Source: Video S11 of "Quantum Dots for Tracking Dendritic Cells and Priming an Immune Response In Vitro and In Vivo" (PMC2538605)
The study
The authors use fluorescent quantum dots (QDs) to label mouse dendritic cells (DCs), and attach the antigen ovalbumin to QDs to study how DCs carrying it and T cells behave in culture and in lymph nodes.

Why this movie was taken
BALB/c mice were injected under the skin with ovalbumin-conjugated QDs in complete Freund's adjuvant. About 12 h later they received ovalbumin-specific T cells from DO11.10 T-cell-receptor transgenic mice, labelled with the dye CMAC. About 8 h after that, draining lymph nodes were removed, kept in warm oxygenated medium and imaged by two-photon microscopy. Blue: CMAC-labelled T cells. Red/pink: QD fluorescence, marking DCs that carry the QDs. A companion movie shows QDs without ovalbumin. Two panels show the same field: left, the individual time points; right, apparently a running overlay that accumulates successive frames (inferred from the frames and the paper's mention of time overlays). The printed clock runs from 00:00 to 22:39, probably min:s; 74 frames, about 19 s apart. No scale bar is visible in the frames.

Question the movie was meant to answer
How do the T cells move, and how do they behave relative to the QD-bearing DCs, when the QDs carry the antigen?

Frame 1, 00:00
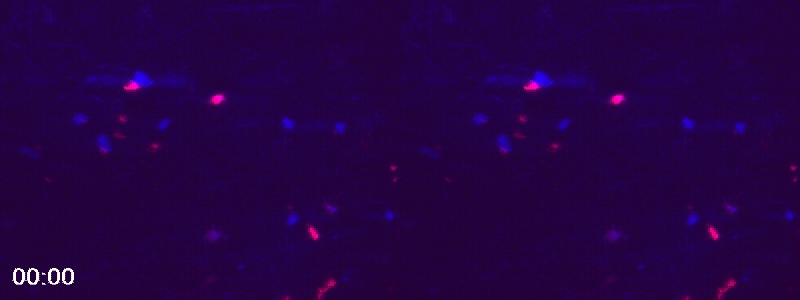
The draining lymph node is staged for the first meeting between antigen-bearing DCs and T cells that can recognise the antigen. After uptake under the skin or within the node, DCs cut ovalbumin into peptides and display them on MHC class II. The DO11.10 receptor recognises one such peptide on I-A^d, the class II molecule of BALB/c mice. In other lymph-node studies, T cells without antigen crawl at about 10 µm/min and touch many DCs briefly, whereas receptor signalling raises calcium, strengthens LFA-1 adhesion and arrests them on the presenting cell. About 8 h after transfer, long contacts would be expected, and the movie tests whether they occur.

The CMAC-labelled T cells are sparse, and several are rounded. One large T-cell signal, perhaps more than one cell, abuts a strong QD deposit, and an elongated T cell below it has QD signal at one end. Other T cells have no obvious QD neighbour. The QD signal is compact and punctate, probably cargo in endosomes, so it under-represents the DC's dendrites: an apparently free T cell may still be touching one. QDs report uptake, not peptide display, and macrophages could carry them too. A single frame shows proximity; only time can separate arrest from a passing touch.

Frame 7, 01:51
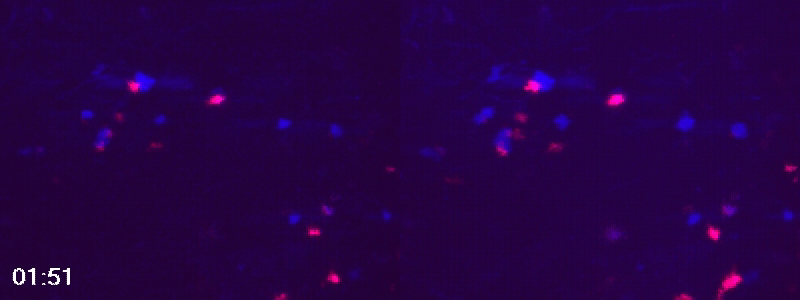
Most of the T cells are barely travelling. At the roughly 10 µm/min of free crawling they should have covered about two cell diameters by now, yet nearly all have moved less than one. The large T-cell signal keeps its contact with the strong QD deposit throughout, and the elongated T cell below keeps QD signal at its lower end: early support for sustained contact, probably held by LFA-1 after receptor signalling. The T cell to its left shifts slightly early on, then stops.

The DC side is also active. From about 01:14 a QD punctum drifts to the elongated T cell's upper end, so QD signal now flanks it. This could be a second DC arriving, or endosomes moving within an unseen dendrite of one already attached.

T cells without visible QD neighbours are equally slow. In the antigen-free companion movie, T cells of the same apparent size typically shift about 1.4 diameters in this time, against about 0.4 here. The slowdown therefore goes with antigen but is not limited to cells beside visible QD. Hidden dendrites, T cells already activated elsewhere, or a less healthy explant could each explain that.

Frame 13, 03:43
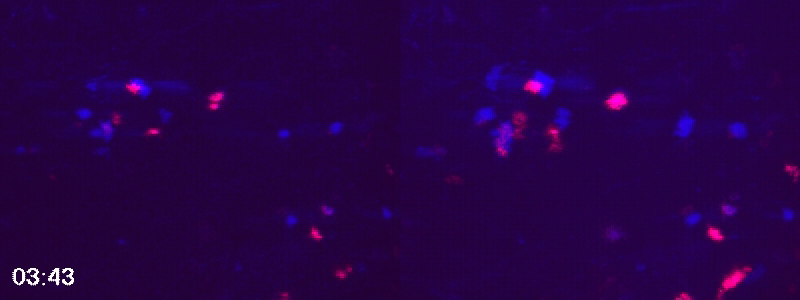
The T cells stay confined while the QD-bearing cells beside them remain active, so contacts are being remodelled rather than simply frozen. The large T-cell signal has now kept its QD partner for the whole 3 min 43 s, and the QD signal increasingly overlaps it. This fits a T cell held by adhesion while both surfaces reshape, although overlap in depth could look the same.

The elongated T cell shortens, then pushes out a side lobe without leaving; its lower QD signal now overlaps the cell body. The upper punctum separates from it by about 02:47 and joins the neighbouring QD cluster by 03:24, so the flanking I noted was transient. That return favours cargo moving within a neighbouring DC's dendrite over arrival of a second DC, though a passing cell fragment is possible.

The strong, apparently T-cell-free QD deposit to the right turns and splits into two lobes, probably endosomes redistributing as that cell reshapes. T cells without visible QD partners also barely travel, so antigen specificity remains unproven.

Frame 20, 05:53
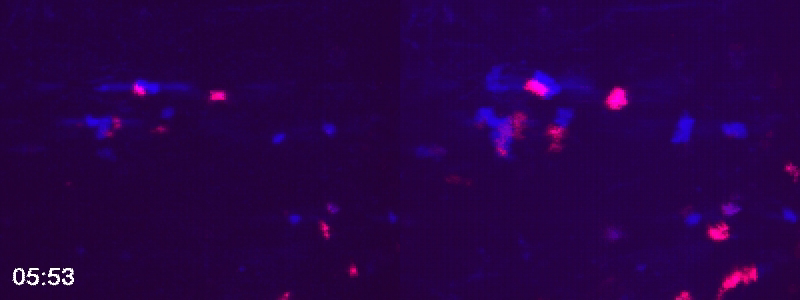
The T cells at the left are now forming a cluster around shared QD-bearing material, while the older contact persists. The T cell to the left of the elongated one, which I described as stopped, closes the gap. By about 04:58 their signals merge into one branched group, with QD puncta along its right side. A single DC may be holding both cells, but a T cell–T cell touch or overlap in depth is also possible.

The large T-cell signal keeps its QD partner for the full 5 min 53 s, although the QD signal swings from its upper to its lower side. By about 05:35 the T-cell signal has stretched into two lobes, with the QD against the left one. This is the first sign that two T cells may share this site, although one elongated cell could look the same.

One QD-bearing cell is truly migrating. At the lower right it has covered roughly two and a half T-cell diameters since the start, with a faint T cell about two diameters ahead moving at the same pace. They may be travelling together or along the same route, without visible contact. Two T cells at right, without visible QD, shift less than one diameter, so slowness alone still does not reveal antigen recognition.

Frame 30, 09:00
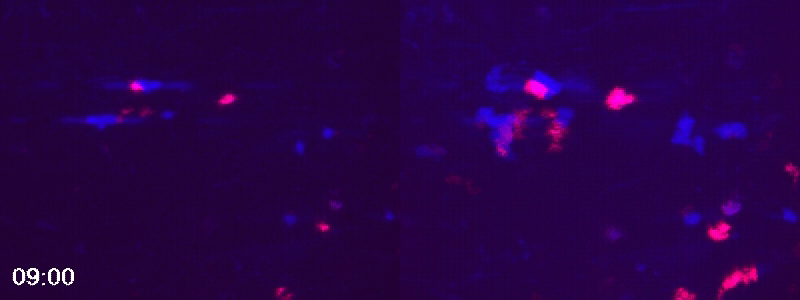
The T cells at the left stay together while their QD contacts turn over. The merged group draws in its lower branch and flattens. The lower QD punctum, previously overlapping the elongated cell, separates by about 07:08 and fades by 09:00, perhaps leaving the focal plane, so that visible association was not lasting. The right-hand puncta remain attached. A neighbouring QD cluster rises beside the small T cell to the right at about 08:23, then shifts back toward the group, probably cargo in a moving dendrite or DC sampling both.

The large T-cell signal still holds its QD partner after 9 min, the best candidate for a stable contact. It stays two-lobed, with QD mainly at its left end, so if two T cells are present the right one may be attached through its neighbour or through unlabelled dendrite. The migrating QD-bearing cell at the lower right and the T cell ahead of it fade together by about 07:08, probably by leaving the focal plane.

A T cell at the right without visible QD makes a burst, covering about 1.3 cell diameters between 07:27 and 08:04, close to ordinary crawling speed, then slows. It shows that this explant can support crawling, which weakens poor motility as a general explanation for confinement.

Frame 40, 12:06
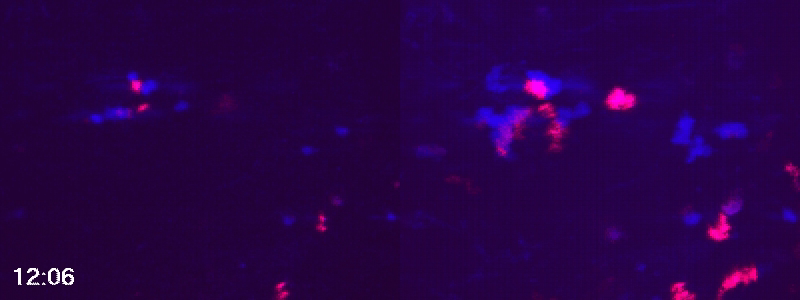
The longest-held site now looks like one QD-bearing cell engaging two T cells. Around 10:33 the T-cell signal divides: a body about the size of its single neighbours rises over the top of the QD deposit, while the larger body sits to the right. By 11:10 the deposit lies between them. The smaller body probably comes from the left lobe, the one that had been against the QD, so the large T-cell signal probably contained two cells. Arrival from another depth or a lobe of one cell remains possible.

The larger body is briefly clear of the deposit at 10:33, by about a third of a T-cell diameter, then lies against it again past 12 min. The site has therefore kept a T cell throughout, but each cell's own hold may loosen and return.

The lower T-cell group also resolves into two bodies by 11:10. The right one overlaps QD puncta, while the left one rounds up nearby with little QD signal, so its merger may have been T cell–T cell contact or depth overlap.

The strong T-cell-free deposit fades while others stay bright, probably leaving the focal plane. Of the two right-hand T cells without visible QD, the upper travels more than one diameter and the lower reverses direction.

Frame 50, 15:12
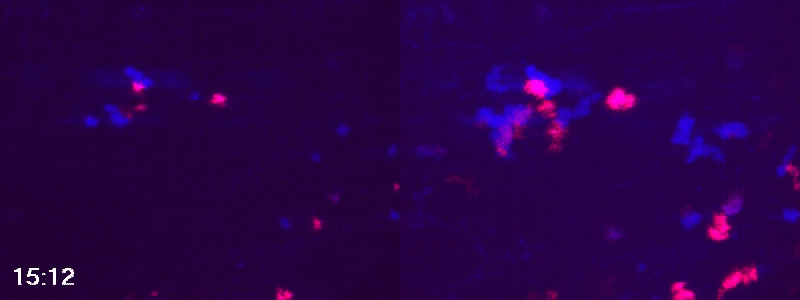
The system now shows both a tether and slow crawling. The larger T-cell body keeps its QD partner past 15 min, but the contact rearranges. The upper T cell pulls away from the deposit by about 13:02, and by 13:58 the gap is about half a T-cell diameter. The larger body then extends up between them, and by 15:12 the T-cell signals form a chain with QD at the lower end. If the upper body was the former left lobe, its QD contact had lasted several minutes before it let go, while the larger body took over the deposit: an exchange of partners at one DC, though hidden dendrites could still link all three.

In the lower group, the QD-associated T cell thickens, then bends with puncta on its flank, while the left cell stays apart.

A T cell comes into view near the right edge by 13:02, drifts slowly, then elongates and covers about 1.6 diameters in 37 s after 14:35, so motility is intact. It never comes closer than about two diameters to the nearest QD punctum, so it says little about release from a DC.

The faded deposit brightens again, supporting a focal-plane exit. A small T cell has crawled about three diameters closer to it since 09:00, stopping about one diameter short.

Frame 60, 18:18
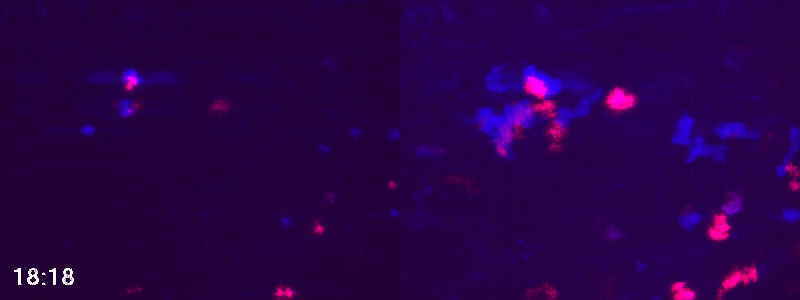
The T cells at the two QD contacts draw in around their partners, while those without visible QD keep shifting slowly. In the longest-held contact, the T-cell chain shortens into a cap over the QD by 15:49. By 18:18 it forms one compact mass overlapped by QD, with contact at this site lasting beyond 18 min. Receptor-driven adhesion and rounding could do this. The compact mass still covers more than twice the area of the smaller body seen on its own earlier, so two T cells stacked or pressed together on one DC remain more likely than a single cell.

The lower QD-associated T cell shifts toward its puncta, then shortens from about 17:41 and ends with QD overlapping its body and along its right side. Its former neighbour briefly elongates and moves slightly farther away, so their earlier merger was probably not lasting adhesion.

Three T cells at the right each travel about one to one and a half diameters, then slow. The small T cell near the strong deposit fades as the deposit dims, probably by a local focal-plane shift, without visible contact.

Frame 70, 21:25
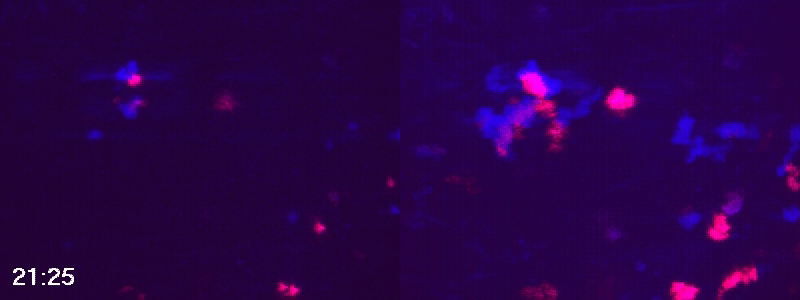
The longest-held contact persists past 21 min while both partners reshape, so the T-cell side looks tethered rather than frozen. Its QD signal spreads across the underside by 19:52, then gathers into a compact mass at the lower right by about 20:47. The T-cell signal next pushes upward and to the left, and by 21:25 it has two lobes. Two T cells sliding over each other on one DC would fit, as would one cell remodelling its cortex around an adhesive synapse.

The lower T cell barely travels and keeps overlapping QD signal, now with puncta on both flanks. These probably mark endosomes in dendrites of one or more DCs around it. Its former neighbour flexes and jitters without leaving, despite little visible QD.

The T cells at the right shift less than a diameter, and the one at the edge dims. Low speed therefore does not separate T cells beside visible QD from the others; only the duration of contact does. The cells away from QD may be held by unlabelled dendrites, or slowed after earlier meetings with antigen.

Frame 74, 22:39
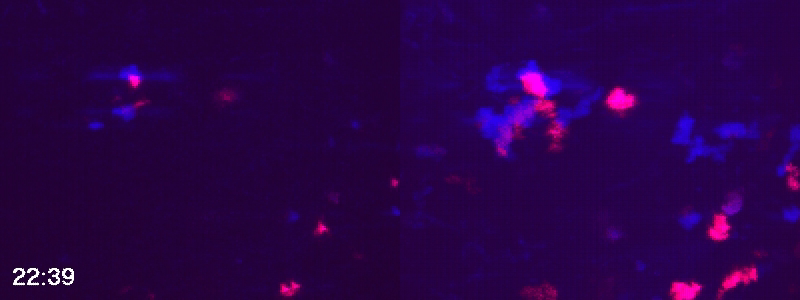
The longest-held contact lasts to the end of the movie: T-cell signal and this QD-bearing cell have stayed together for at least 22 min 39 s while continually reshaping. The two T-cell lobes draw together again over the compact QD mass, which shifts slightly to their underside. This repeated parting and closing fits two adjacent T cells, though one cell's shape changes are not excluded.

The lower T cell slides about half a diameter away from its QD signal, which narrows into a streak at the cell's upper right edge by 22:20, leaving only weak QD signal over the body. The streak is probably endosomes aligned in a dendrite, with the T cell slipping along it or starting to let go.

T cells at the right hardly move now. Their overlay paths are longer than the main pair's compact footprint, yet the longest is only about five diameters end to end. In the antigen-free companion movie, T cells trace long paths, with a typical net shift of about 1.8 diameters in 3.7 min against 0.7 here. The whole T-cell population is therefore slowed, beside QD or not. This fits antigen-driven arrest, from one field per condition.

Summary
Dendritic cells (DCs) show ovalbumin peptides on MHC class II to DO11.10 T cells, which either crawl on or adhere when their receptors are engaged. Here nearly all T cells are slow, and a few are tethered. The longest contact, between CMAC-labelled T-cell signal and a strong QD deposit, runs from 00:00 to 22:39. It remodels throughout: the T-cell signal becomes two-lobed by 05:35, divides around 10:33 into a body of single-cell size and a larger one on either side of the QD, rejoins by 15:12, compacts by 18:18, and shows two lobes again by 21:25. Two T cells probably share this DC. Below it, T cells gather around QD puncta by 04:58, then resolve into a QD-associated cell and a neighbour with little QD by 11:10. At the right, T cells without visible QD move in short bursts (07:27–08:04, and after 14:35) and pause. QD-bearing cells mostly stay local while their puncta move, split and rejoin, but one at the lower right migrates more than two T-cell diameters before fading by 07:08. Receptor signalling probably maintains the long contact, but was not imaged. LFA-1 may help: in another lymph-node study, loss of its DC ligands (ICAM-1 and -2) reduced stable contacts of 20 min or more by about half, while less stable receptor-dependent arrests remained (PMC6682365).

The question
The movie answers in two parts. First, T cells are slowed across the field. Their typical net shift in 3.7 min is about 0.7 of a cell diameter, against about 1.8 in the antigen-free companion movie, where T cells trace long paths. T cells without visible QD are as slow as those beside it. Second, some contacts last: T-cell signal stays at one deposit for all 22 min 39 s, though individual T cells there may exchange places, and a lower T cell overlaps QD puncta from about 11:10 until the contact narrows near 22:20. Proximity does not always hold a T cell: the small T cell approached by a QD cluster at 08:23 crawls off toward another deposit by 15:12. This fits antigen-driven arrest, with the companion as support. It is one field per condition, and QD marks cargo rather than the whole DC, so replicate nodes and a DC membrane label are needed.

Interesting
First, the T cells away from visible QD are as confined as those touching it. Unseen dendrites, antigen on unlabelled DCs, or slowing that outlasts an earlier contact could explain this. The slowness is clear; its cause is not, and a less healthy explant is not excluded. Non-specific T cells of a second colour in the same node, calcium imaging and a DC membrane label would separate these.

Second, the strong QD deposit right of the main pair gains no visible lasting T-cell partner; the small T cell stops about one diameter short. Antigen load may not predict engagement. That cell could be a macrophage or a DC displaying little peptide. Confidence is low, because this is one deposit, it dims with focus, and T cells are sparse. CD11c and macrophage reporters with a peptide–MHC stain would test it.

Third, a T cell at the lower right stays within about three diameters of a QD-bearing cell, near a body carrying both signals, and shifts less than one diameter in 22 min 39 s. It may be held by unseen dendrites, and the mixed body may be a phagocyte with T-cell debris, or overlap in depth. The confinement is sure, the explanation speculative. Membrane labels, calcium imaging and a viability dye would help.

